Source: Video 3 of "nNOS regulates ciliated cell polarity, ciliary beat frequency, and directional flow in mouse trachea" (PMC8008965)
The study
The authors compare tracheas of wild-type mice and nNOS-null mice (nNOS KO, exon 6 deleted), studying the multiciliated cells, their cilia and the fluid flow they generate, with and without drugs acting on nitric oxide (NO) signalling.

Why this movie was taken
It belongs to the flow assay. Tracheas were cut lengthwise, flattened and placed in a viewing chamber; 0.2 µm fluorescent beads were added and tracked with Imaris spot tracking. SNAP is a chemical NO donor, longer-lived than the NOC7 used in other movies. Four panels: wild type (top left), wild type + SNAP (top right), nNOS KO (bottom left), nNOS KO + SNAP (bottom right). White spots mark tracked beads; lines are their tracks, coloured by time from blue (early) through red and yellow to white (late), with a moving pointer on the bar below. Cilia are not shown. Scale bar 50 µm. No clock is printed; the methods say 200 frames, about 20 s, were analysed per file.

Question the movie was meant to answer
How do beads move over the tracheal surface in each genotype, with and without SNAP?

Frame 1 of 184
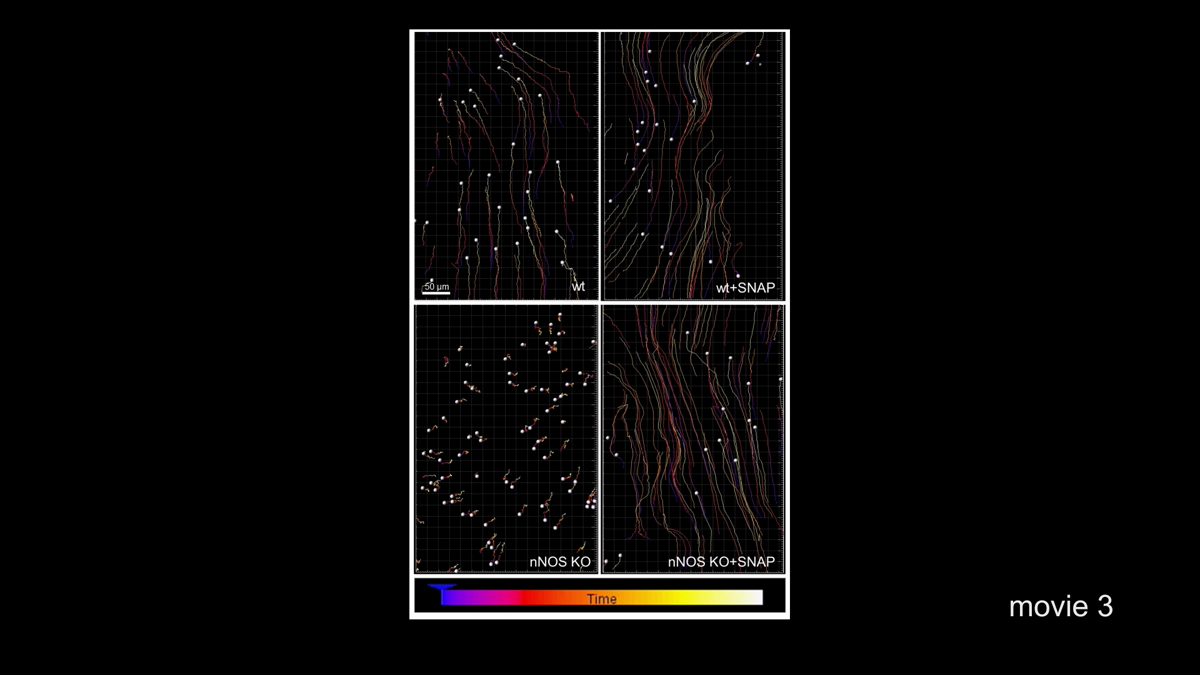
Multiciliated cells in the tracheal lining each carry many motile cilia, whose asymmetric beating pushes the fluid above them. Useful transport requires the cilia to beat fast enough and to share an orientation within and between cells; in life this clears mucus toward the larynx. nNOS makes NO from arginine, and in other airway work NO raises beat frequency, partly through cGMP signalling. The experiment asks whether losing nNOS weakens this flow, and whether NO released by SNAP restores it. The beads report flow only, so they cannot separate slow beating from misaligned cilia.

The tracks are already drawn for the whole recording, so this opening frame previews the outcome. Wild-type epithelium carries beads along long, roughly parallel paths, many exceeding 100 µm, and SNAP-treated wild-type tissue does likewise along curving streams. The nNOS-null epithelium barely transports them: tracks are kinked and mostly span a few tens of micrometres or less. Diffusion could move such small beads about 10 µm in 20 s, but many neighbouring tracks lean the same way, suggesting weak residual drift. With SNAP, null tissue shows long, aligned streams, so its cilia probably retain the machinery to drive directional flow when NO is supplied.

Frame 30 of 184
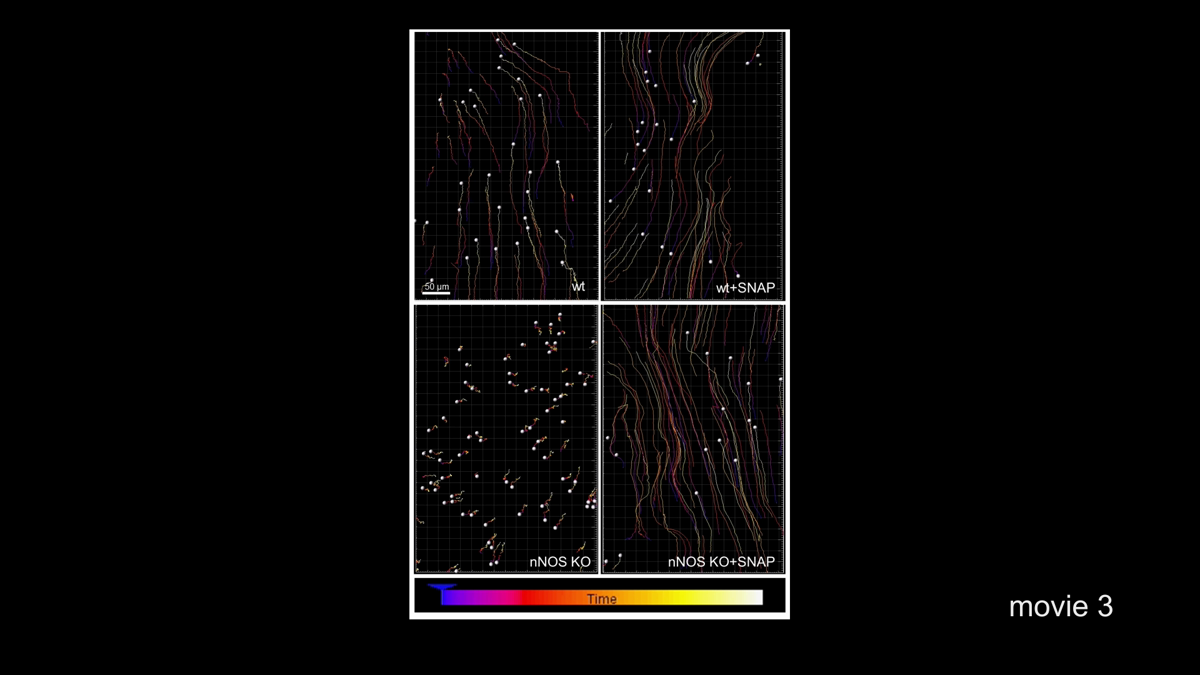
The epithelium shows no new behaviour here: nothing has moved in any condition and the time pointer has not left the beginning. Even wild-type beads are stationary, so this is a held opening view, not a pause in ciliary beating.

The four tissues are not held at the same moment of their recordings. Beads over nNOS-null and SNAP-treated wild-type tissue sit mostly at the early ends of their tracks, whereas those over wild-type and SNAP-treated null tissue sit mostly at the late ends. Empty tracks therefore cannot be read as beads still to be carried in from upstream.

In the nNOS-null trachea nearly every short track already has its bead, so much the same beads linger over the same few cells throughout the recording. Most of these tracks lean the same way from their early ends, which supports the weak shared drift noted before. That drift could come from feeble ciliary pumping or from slow background flow in the chamber.

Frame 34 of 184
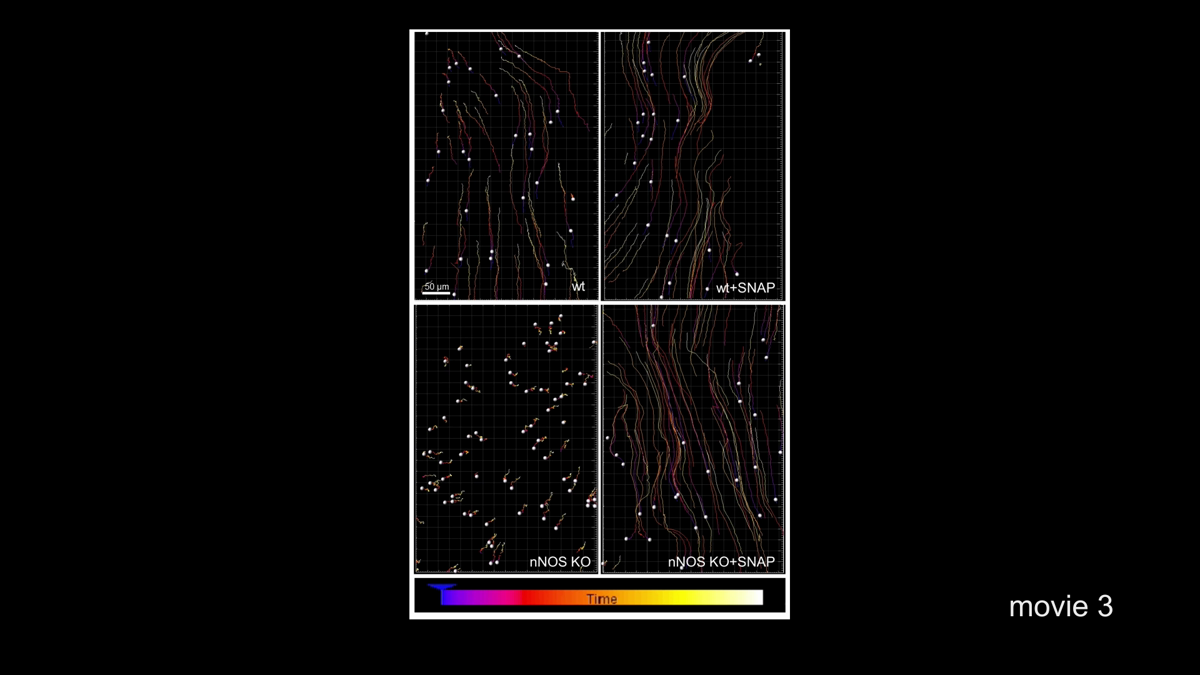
Cilia-driven flow now places beads along the early stretches of long, aligned tracks in every condition except the untreated nNOS-null trachea. Beads over SNAP-treated wild-type tissue lie about 7-25 µm beyond their held positions, and wild-type beads sit a similar distance past the early ends of their tracks. Neighbours head the same way, as expected when many multiciliated cells push in a common direction. The time pointer has not visibly moved, so this is a jump out of the held view and gives a direction but no speed.

Null beads shift by about 0.5-3 µm, close to what diffusion or slow background drift could produce, so the failure of transport is present from the outset. In SNAP-treated null tissue, beads lie along the early stretches of long aligned streams, consistent with restored pumping. SNAP was already present when filming began, so the movie cannot show how quickly NO acts.

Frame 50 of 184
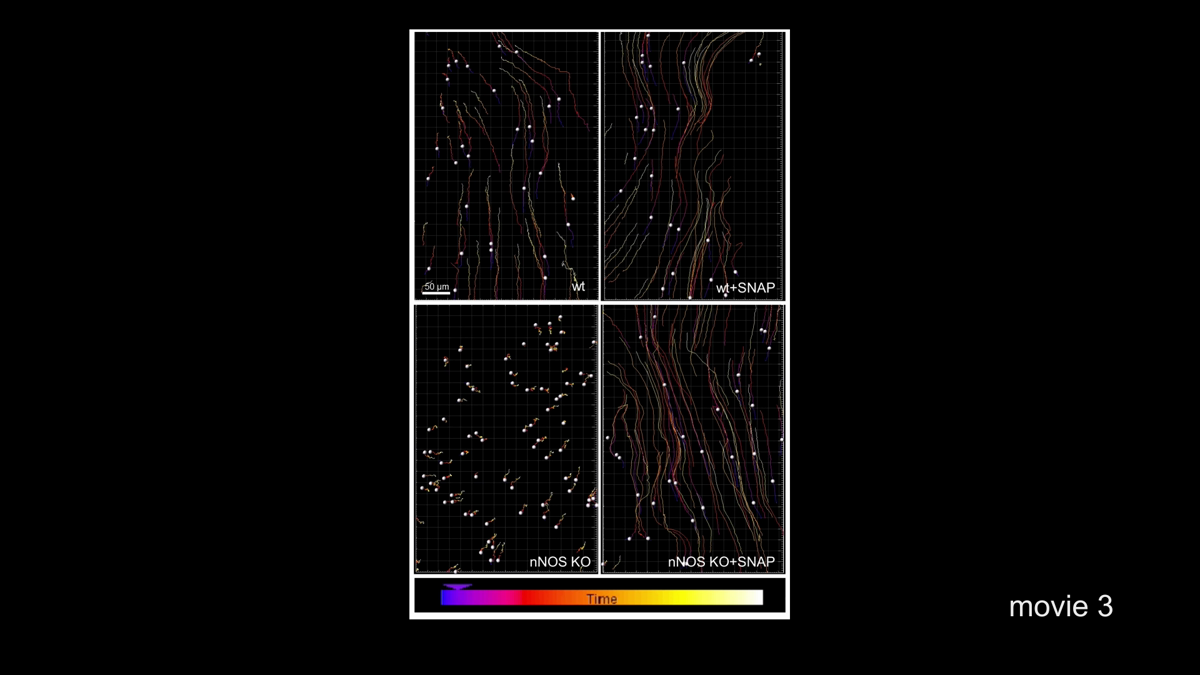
Cilia-driven transport is already steady in all but the untreated nNOS-null tissue. The time pointer has advanced about 5% of the bar, roughly 1 s if the bar spans 20 s. In that time most wild-type beads move about 4-17 µm (typically 10) and most SNAP-treated wild-type beads about 6-21 µm (typically 15). Null beads shift only about 2 µm each, but averaged over some 70 beads they share a drift of about 0.8 µm in one direction, a slow common motion hidden beneath diffusion.

SNAP-treated null tissue carries its beads typically 17 µm and the fastest about 40 µm, at least matching wild type. NO shortage could therefore explain the weak flow, although SNAP could also boost beating generally and mask another defect. Its current is uneven: beads in the central streams race ahead while a few along one flank barely move, probably reflecting local ciliation, beat coordination or bead height above the cilia. New beads join the SNAP-treated tissues, some at the upstream edge and others mid-field, where they probably drift into focus.

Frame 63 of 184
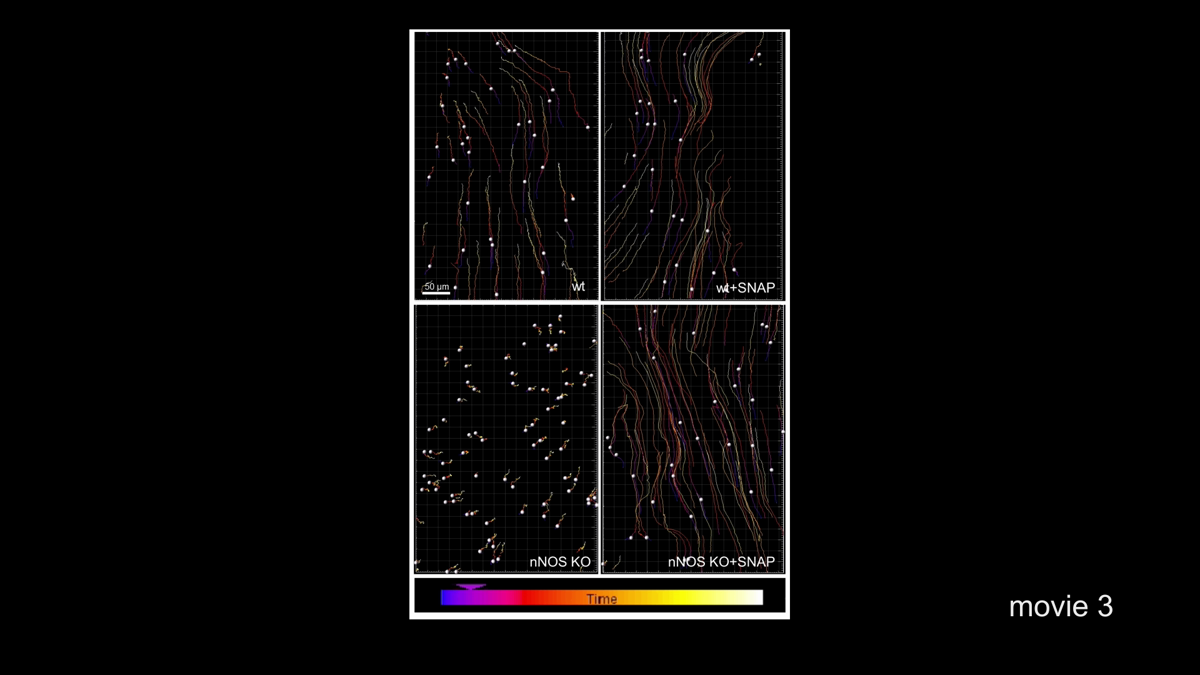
Multiciliated cells keep up steady directional pumping in every condition except the untreated nNOS-null trachea. The pointer advances about 4% of the bar, roughly 0.8 s. In that time most wild-type beads move about 3-11 µm and most SNAP-treated wild-type beads about 5-17 µm, all broadly along their neighbours' heading. Null beads shift only about 1-3 µm, no more than diffusion alone would give beads this small. As a group they again creep about 0.9 µm the same way, so the null tissue or its surroundings produce a slow drift roughly a tenth as fast as wild-type flow.

SNAP-treated null tissue has the fastest beads: the typical distance is about 13 µm, the quickest quarter cover more than 20 µm, and one in a central stream covers about 50 µm. Nearby flank beads barely move, so supplied NO has not made the flow uniform. Differences in ciliation, alignment or bead height could explain this.

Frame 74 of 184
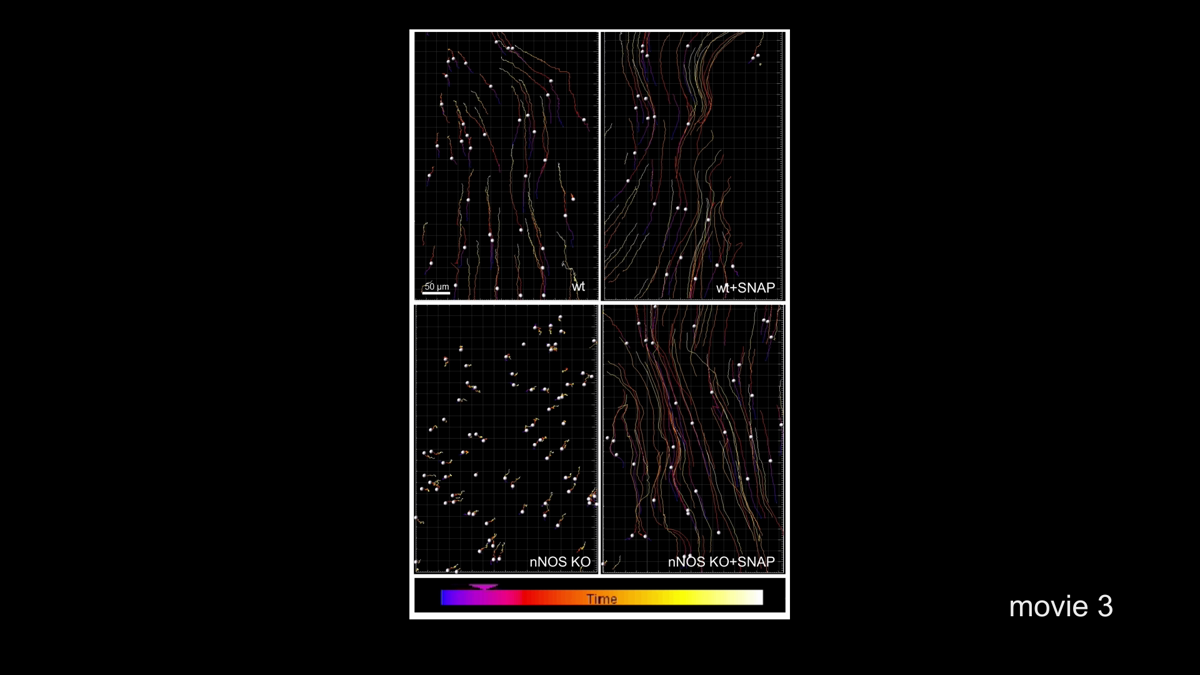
The multiciliated cells pump at a steady rate, with no sign of the current weakening or reversing. Over another roughly 4% of the bar (about 0.8 s), most wild-type beads move about 3-12 µm (typically 6) and most SNAP-treated wild-type beads about 5-20 µm (typically 12), one of them near 32 µm. In this field extra NO goes with about twice the wild-type flow, although one field per condition cannot establish the effect.

SNAP-treated null tissue moves its beads typically 12 µm, with the fastest central ones at 30-35 µm, while beads along one flank shift only a few micrometres or less. Two of these flank beads have stayed put since motion began, so either pumping is weak there or those beads are stuck or lie very low. Untreated null beads still move only about 1-3 µm each, within reach of diffusion, yet they keep the same slight common heading.

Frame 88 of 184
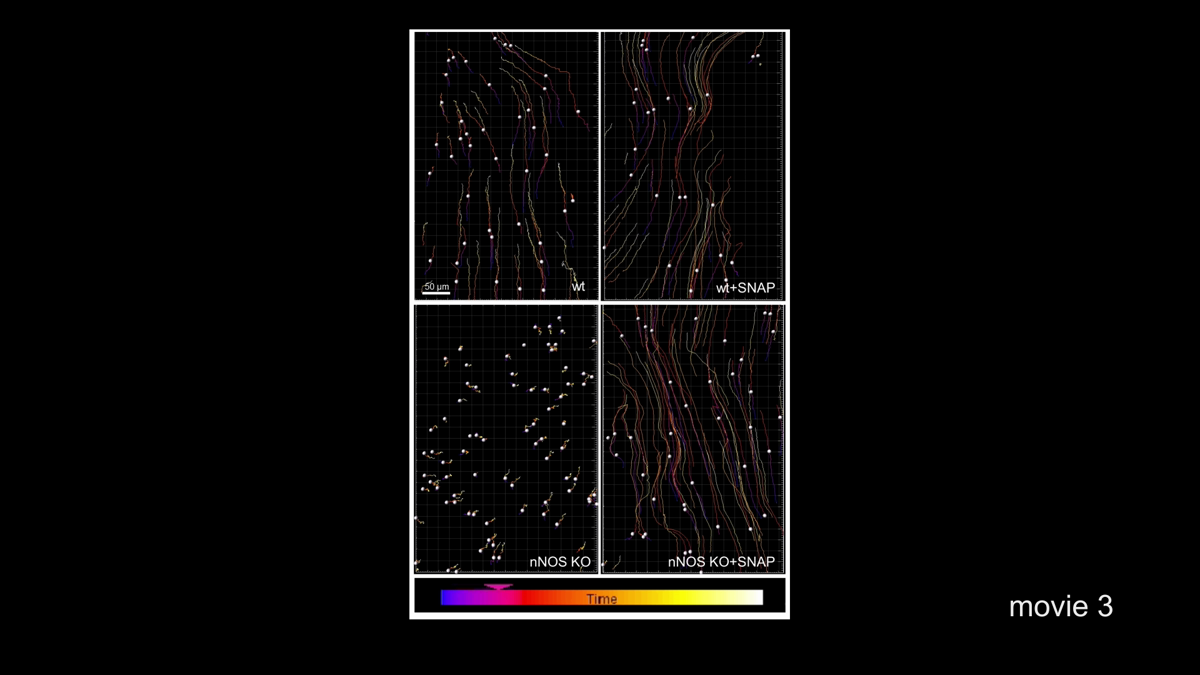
The multiciliated cells hold their pumping rate for another 4% of the bar (about 0.9 s). Most wild-type beads advance about 3-12 µm, most SNAP-treated wild-type beads about 7-22 µm, and beads in SNAP-treated null tissue typically 14 µm, with the fastest above 30 µm. Untreated null beads again shift only about 1-3 µm, within reach of diffusion.

The pumping tissues all carry slow beads as well as fast ones. Those near one corner of the wild-type field and a small cluster over SNAP-treated wild-type tissue barely move, so uneven flow is not peculiar to the rescued null epithelium. Flow can vary because multiciliated cells are interspersed with non-ciliated cells, but beads also move differently depending on their height or if they stick to the surface.

The slow flank in SNAP-treated null tissue is not uniformly slow, since one bead there travels about 45 µm close to nearly stationary neighbours. Bead height or sticking therefore explains it at least as well as a lasting regional weakness.

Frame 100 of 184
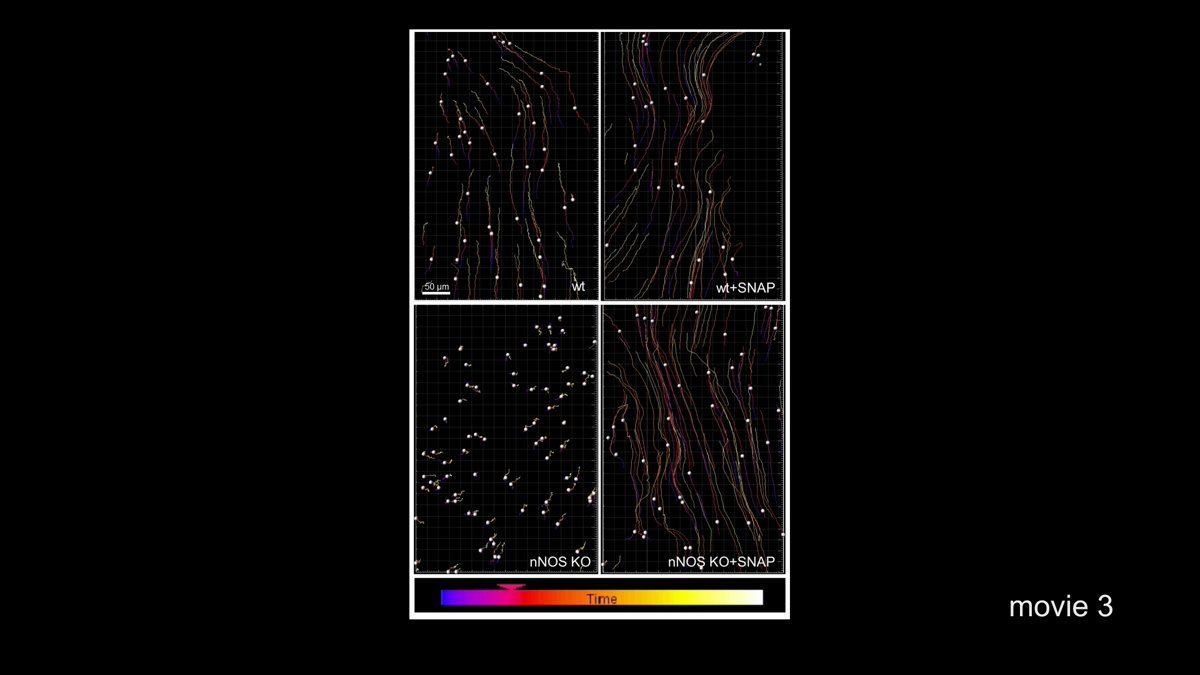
The multiciliated cells hold their directional pumping for another 4% of the bar (about 0.8 s). Most wild-type beads advance about 2-9 µm and most SNAP-treated wild-type beads about 6-21 µm; beads in SNAP-treated null tissue typically move 12 µm, the fastest 30-38 µm. Unstimulated mouse tracheal cilia beat about nine times per second in other work (PMC2654158), so each displacement probably sums several strokes; this frame spacing could not show single strokes in any case.

In the rescued null tissue, a nearly motionless bead now sits beside the fast central stream, while one on the slow flank travels about 35 µm. Such close contrasts fit beads sticking or lying at different heights, although a patchy ciliary defect is not excluded.

Untreated null steps are still only about 1-3 µm, but about 70% of beads share the direction in which their tracks lean, giving a group drift near 1 µm. Weak ciliary flow or chamber drift could cause this.

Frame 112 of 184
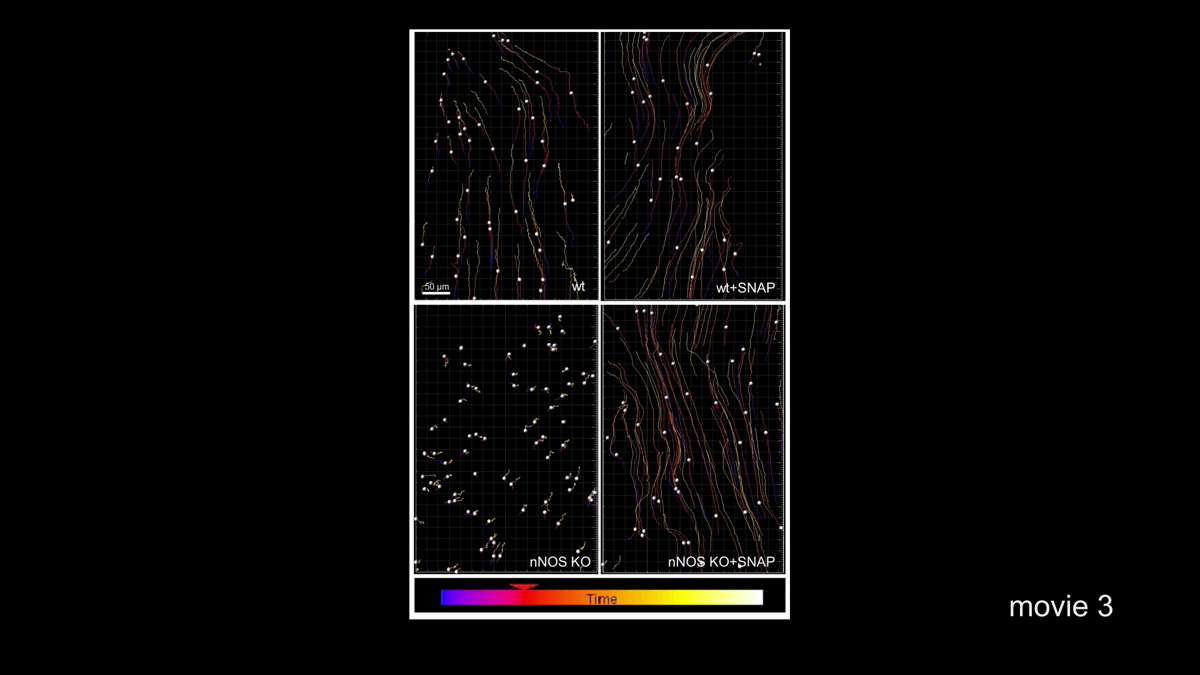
The multiciliated cells keep up directional pumping for another 4% of the bar (about 0.8 s). Most wild-type beads advance about 3-12 µm, although one near the edge of the field covers about 27 µm. Most beads in SNAP-treated wild-type tissue move about 6-27 µm, with one near 50 µm, and beads in SNAP-treated null tissue typically move 13 µm, the fastest central ones about 40 µm. The ranges overlap, so the conditions differ in typical speed rather than in what any one bead can do. Untreated null beads again shift only about 1-3 µm.

In the rescued null tissue, two neighbouring beads on or near the slow flank surge and then slow, one covering about 60 µm in all. Their neighbours at the edge of the field stay put. Such surges could come from beads freeing themselves or changing height in the current, though tracking errors are possible.

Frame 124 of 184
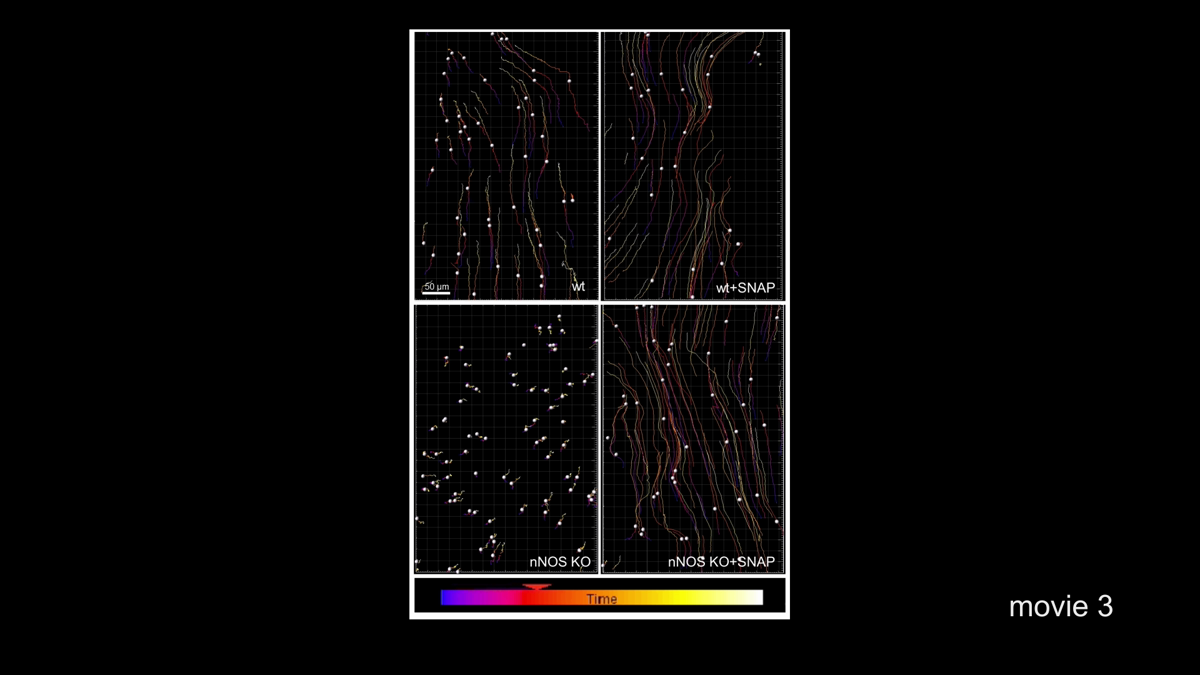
The multiciliated cells keep driving directional flow for another 4% of the bar (about 0.8 s), and its routes look fixed even though bead speeds vary. In SNAP-treated wild-type tissue, most beads advance about 7-30 µm. One apparently covers about 65 µm along the same curved stream as slower neighbours. Such repeatable curves fit a stable local pattern of cilium orientation, although tissue shape could also bend the flow. Several beads vanish mid-field there, probably by leaving focus, so the tracks do not follow every bead's full journey.

Most wild-type beads move about 2-9 µm, with one near 22 µm. Beads in SNAP-treated null tissue typically move 14 µm, the fastest tenth more than 25 µm. The wild-type distances are slightly below the previous interval's but close to earlier ones, so they do not establish slower beating. On the rescued flank, one bead moves nearly 40 µm while decelerating beside almost motionless neighbours, again suggesting changing height or surface contact. Untreated null beads still shift only 1-3 µm.

